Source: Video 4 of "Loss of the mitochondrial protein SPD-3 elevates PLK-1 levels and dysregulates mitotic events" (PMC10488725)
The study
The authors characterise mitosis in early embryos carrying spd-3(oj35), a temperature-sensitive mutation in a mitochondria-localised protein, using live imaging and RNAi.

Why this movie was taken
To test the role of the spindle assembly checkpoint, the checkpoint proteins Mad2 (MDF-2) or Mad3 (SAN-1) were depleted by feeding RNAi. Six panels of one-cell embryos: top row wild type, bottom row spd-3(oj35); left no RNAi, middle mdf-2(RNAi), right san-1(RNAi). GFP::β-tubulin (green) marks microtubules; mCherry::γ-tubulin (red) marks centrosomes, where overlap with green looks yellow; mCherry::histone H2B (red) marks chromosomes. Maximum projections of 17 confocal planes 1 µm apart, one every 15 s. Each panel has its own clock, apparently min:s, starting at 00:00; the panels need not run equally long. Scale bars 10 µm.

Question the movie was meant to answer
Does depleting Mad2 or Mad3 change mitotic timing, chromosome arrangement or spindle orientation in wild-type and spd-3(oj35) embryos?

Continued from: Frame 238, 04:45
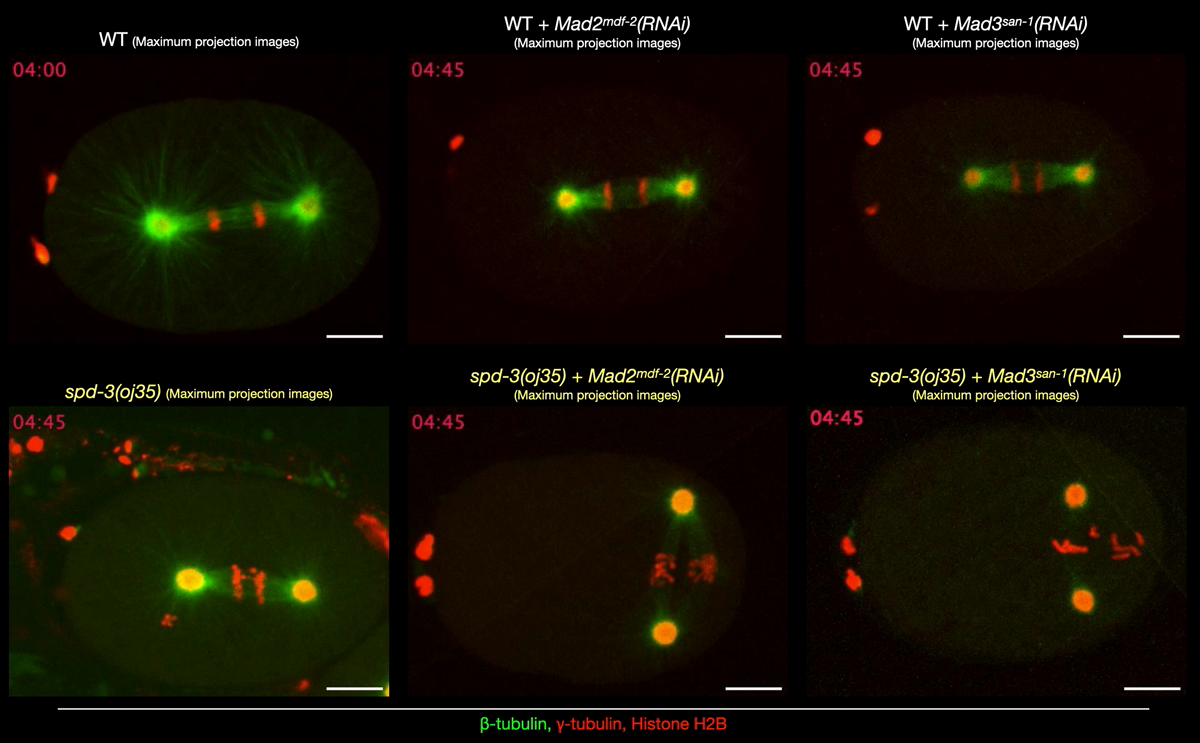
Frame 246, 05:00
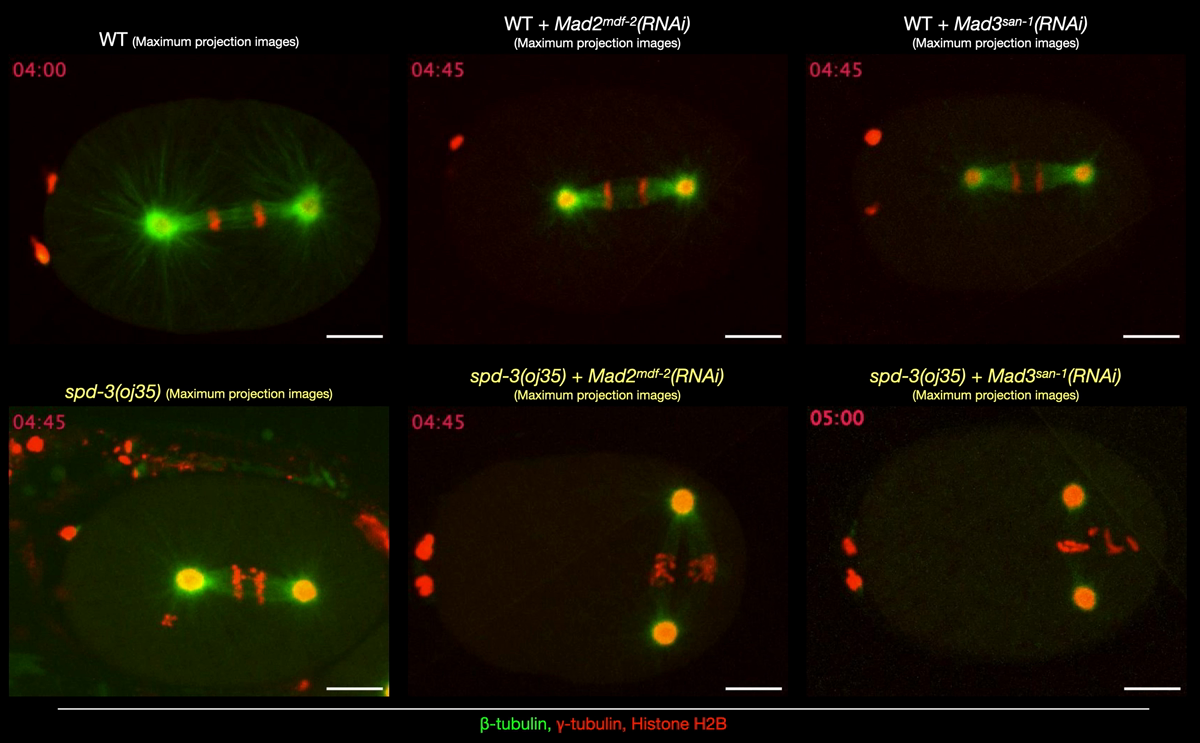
The *spd-3(oj35)*; *san-1(RNAi)* embryo is still in prometaphase, slowly gathering its chromosomes toward the spindle axis. The posterior set moves inward by about 1 µm, narrowing its gap from the anterior row from roughly 4 to 3 µm, and its scattered bodies close into fewer, partly overlapping ones. The inward drift seen earlier therefore continues. This favours a sustained pull by kinetochores and microtubules over random wandering, although tubulin is too faint to show individual attachments.

The poles stay about 18-19 µm apart and nearly transverse. Since they do not spread and no sister sets move toward them, cohesin has probably not yet been cleaved. Mad3 depletion has thus not forced anaphase before alignment here, perhaps because other checkpoint activity remains, RNAi is incomplete, or APC/C activation is not yet due.

The other five clocks have not advanced, so their unchanged spindles say nothing about timing.

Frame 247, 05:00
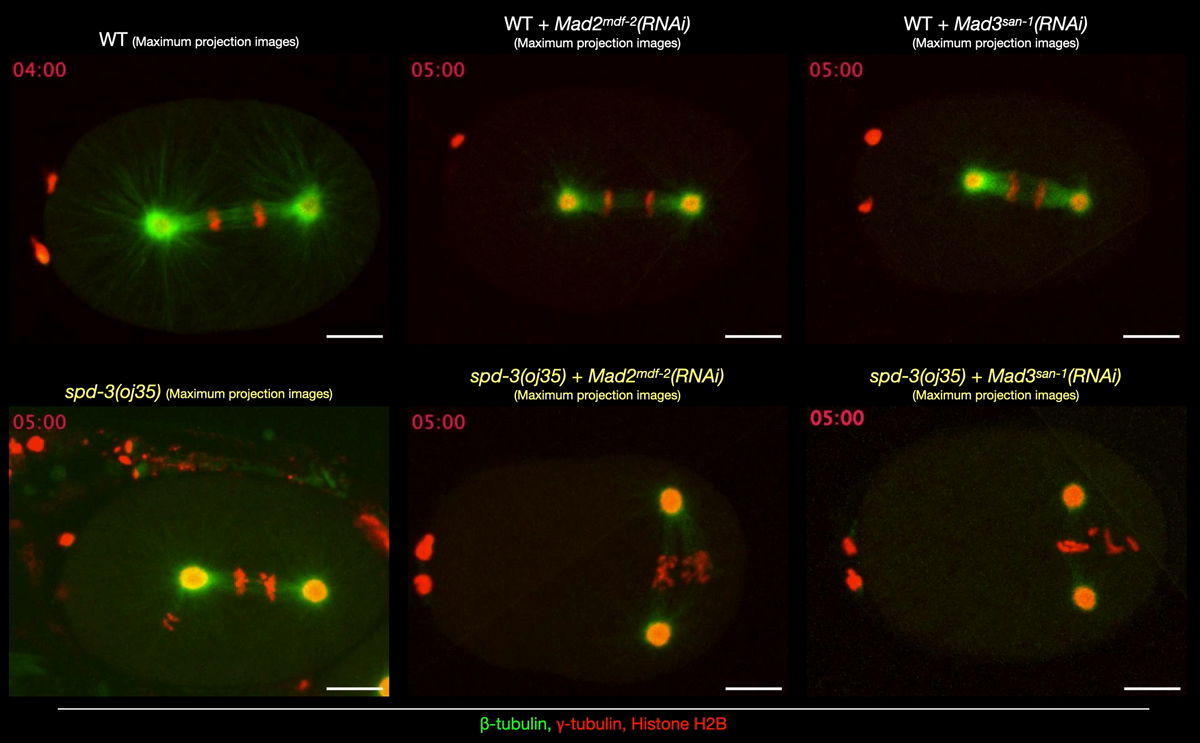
Anaphase advances in three embryos as the sister sets, probably freed from cohesin, are carried further apart. Over 15 s the sets spread from about 6 to 7 µm in wild type with *mdf-2(RNAi)*, from 4 to 5 µm with *san-1(RNAi)*, and from 4 to nearly 6 µm in *spd-3* alone. The *spd-3* poles also separate by about 1 µm on a near-longitudinal axis, so its late anaphase still elongates the spindle. The chromatin bridge between its sets is stretched thin and the lagging body persists, while its stray chromosome fragments stay outside. The *san-1(RNAi)* spindle barely lengthens but swings about 12°, continuing the rocking probably driven by cortical pulling on astral microtubules.

In the *mdf-2(RNAi)* mutant, the two chromosome sets move sideways toward each other, from about 7 to 6 µm apart between centres, while the poles stay about 24 µm apart and transverse. The small bodies begin to spread along the spindle, and the cortex anterior to the spindle starts to indent. The embryo is therefore probably leaving mitosis although its two sets never shared a plate, so the sideways merging looks like the two microtubule bundles closing up during anaphase rather than late congression.

The wild-type and mutant *san-1(RNAi)* clocks have not advanced.

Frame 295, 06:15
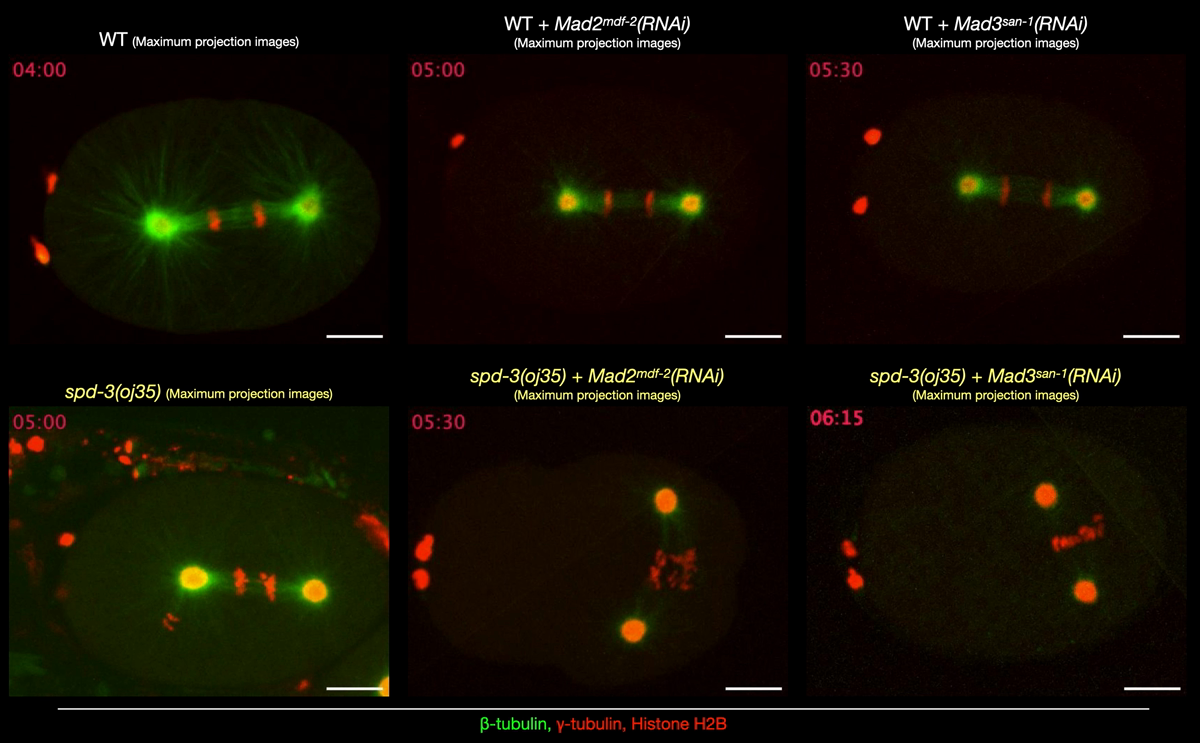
The *spd-3(oj35)*; *san-1(RNAi)* embryo finally congresses its chromosomes. Kinetochore pulling probably brings the posterior set in until the two sets join by about 05:45, shrinking from about 14 to 9.5 µm across by 06:15. The axis then turns, about 17° in all, mainly as one centrosome moves anteriorly. The ragged plate tilts with it, staying perpendicular to the poles, as expected if microtubules link chromosomes to both. Pole spacing holds near 18 µm and no sisters separate by 06:15, so Mad3 depletion has not triggered anaphase before congression here.

The *mdf-2(RNAi)* mutant is in a failing anaphase by 05:30. The cortex anterior to its transverse spindle indents from both sides, narrowing the cell from about 38 to 34 µm, as expected when mitotic exit switches on the cleavage machinery. Its chromosomes spread further along the spindle, but the two sets, about 4.5 µm apart between centres, yield no clean sister masses, and the axis turns only about 6°. Division is thus starting over chromosomes that never aligned together, as a disabled checkpoint would allow.

In wild type with *san-1(RNAi)*, the sets spread from 5 to nearly 8 µm by 05:30 as the spindle rocks and elongates. The other three clocks have stopped.

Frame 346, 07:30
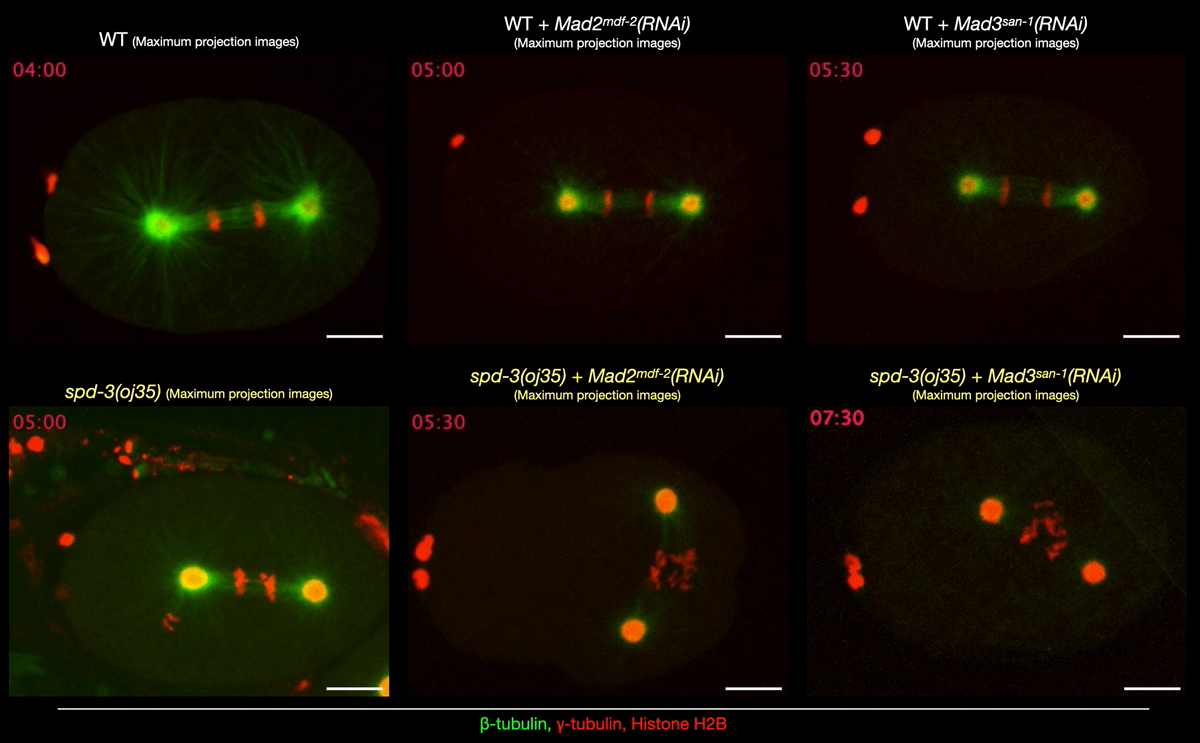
The *spd-3(oj35)*; *san-1(RNAi)* embryo enters anaphase, probably as APC/C-Cdc20 activates separase and sister cohesin is cut. Its ragged plate widens and begins to split by 06:30. By 07:30 the half formed by the original anterior set has opened to about 5.5-6 µm, but the end formed by the posterior set, the last to congress, remains joined, leaving the chromatin in a C shape. Lagging or merotelically attached chromatids probably make that link, since late, hurried attachment favours such errors, though overlap in the projection could contribute.

The poles spread from about 18 to 21.5 µm while the axis turns some 35° toward the long axis, fastest after 06:45, ending oblique at roughly 30°. Both centrosomes move, so stronger cortical dynein pulling on astral microtubules in anaphase probably supplies the torque as well as elongating the spindle. *spd-3* alone also turned, and so does an untreated *spd-3(oj35)* embryo in a companion movie of the study during its anaphase, so this late rotation need not reflect Mad3 loss. Anaphase followed congression, so nothing here shows premature exit. The other five clocks have stopped.

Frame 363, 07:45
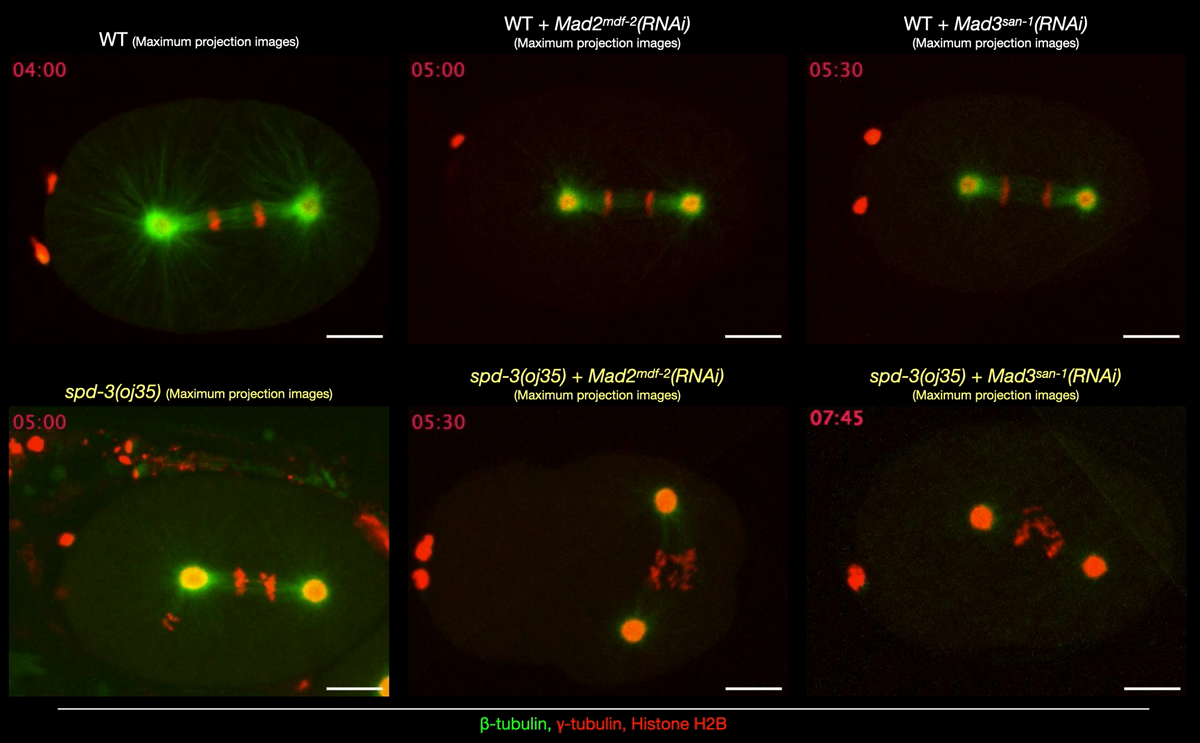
The *spd-3(oj35)*; *san-1(RNAi)* embryo keeps turning its anaphase spindle toward the long axis, but its chromosomes segregate little further. The axis swings another 6° or so, to about 24°. The anterior centrosome moves about 1.5-2 µm and the posterior one about 1 µm, while pole spacing grows by only about 0.5 µm. Cortical dynein pulling on the asters probably supplies this turning force, although tubulin is too faint to show the astral microtubules.

The free ends of the two H2B-marked sets are about 6 µm apart, only some 0.5 µm more than before, and the other end is still joined. The persistence of that link favours lagging or merotelically attached chromatids, though projection overlap remains possible. More than a minute after this plate began to split, the sets are less separated than in wild type with *san-1(RNAi)*, which reached nearly 8 µm in about one minute. Segregation is therefore slow and untidy even with Mad3 targeted. The other five clocks have stopped.

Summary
In the one-cell embryo, centrosomal microtubules capture chromosomes through their kinetochores, and astral microtubules, probably pulled by cortical dynein, position the spindle. Loss of cohesin then releases the sisters. Wild type starts with its centrosomes near the long axis, forms a tight plate by 01:30 and splits it by 03:15. Wild types given *mdf-2* or *san-1* RNAi admit tubulin to their nuclei at about the same clock time (around 00:30-00:45), align more slowly, and split at 04:00 and 04:30.

In *spd-3(oj35)*, pronuclear centration and centrosome rotation have probably failed by 00:00. Separate chromosome sets flank an oblique or transverse axis with few microtubules in its centre (01:30). Untreated, the mutant gathers a ragged plate, turns its axis and splits at 04:30, with a chromatin bridge and a lagging body (04:45). With *mdf-2(RNAi)* it stays near-transverse, probably releases its sisters at about 04:15 while the two sets are still some 9 µm apart, and starts to furrow by 05:00-05:30 without clean segregation. With *san-1(RNAi)* it gathers its chromosomes by 05:45, begins splitting near 06:30, and turns to about 24° by 07:45 with its sister sets still joined at one end.

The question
The movie answers partly. It is clearest on orientation and arrangement: neither depletion visibly disturbs them by anaphase in wild type (05:00, 05:30), and neither rescues them in the mutant. Misplaced axes and separated sets precede any checkpoint decision (00:00, 01:30). Both treated mutants look worse than the untreated one at 04:45, but they also began with more posterior, more transverse spindles.

On timing, neither RNAi hastens anaphase in wild type. Counted from tubulin entry, anaphase takes roughly 2.75 min untreated against 3.5-4 min with RNAi. Elsewhere *mdf-2(RNAi)* did not change the duration of mitosis in wild type (PMC11022077), so this spread may be variation between embryos. *spd-3* splits about 4 min after its envelopes open, later than wild type. With *mdf-2(RNAi)* the mutant enters anaphase at a similar time but with unaligned sets, consistent with a lost checkpoint. With *san-1(RNAi)* it waits about two minutes longer, until the sets join, so either some checkpoint activity remains or something else delays it. Each condition is one embryo, without evidence of depletion efficiency.

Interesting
First, untreated *spd-3* enters anaphase with a chromosome stranded beyond one pole, which becomes several bodies by 05:00. One stray chromosome may signal too weakly to hold the checkpoint, or may be attached to the nearer pole, while cohesin is lost cell-wide. I am sure it is stranded, less sure its sisters separated. Imaging MDF-1 at its kinetochores and labelling cohesin would test this.

Second, mutant chromosomes stay in two sets on a diamond of microtubules (01:30), probably the parental genomes on partly separate bundles. In a companion movie of another *spd-3(oj35)* embryo, the lamina disappears from the posterior pronucleus before the anterior one, each holding its own chromosomes. In other work, lamina that fails to disassemble keeps parental chromosomes apart through mitosis (PMC7544505). Delayed or uneven envelope removal could thus hold the sets apart here. Their separation is clear; parental identity is likely; the membrane cause is a guess. Imaging LEM-2 with marked sperm chromatin would test it.

Third, *spd-3*; *mdf-2(RNAi)* furrows anterior to a transverse spindle carrying two unmerged chromosome sets (05:30). I am sure of the indentation on both sides and fairly sure of anaphase, from the doubled chromosome bodies at 04:30. Asters or cortical polarity, rather than the spindle midzone, may place this furrow. The panel stops there; longer imaging with NMY-2::GFP would show whether it completes.

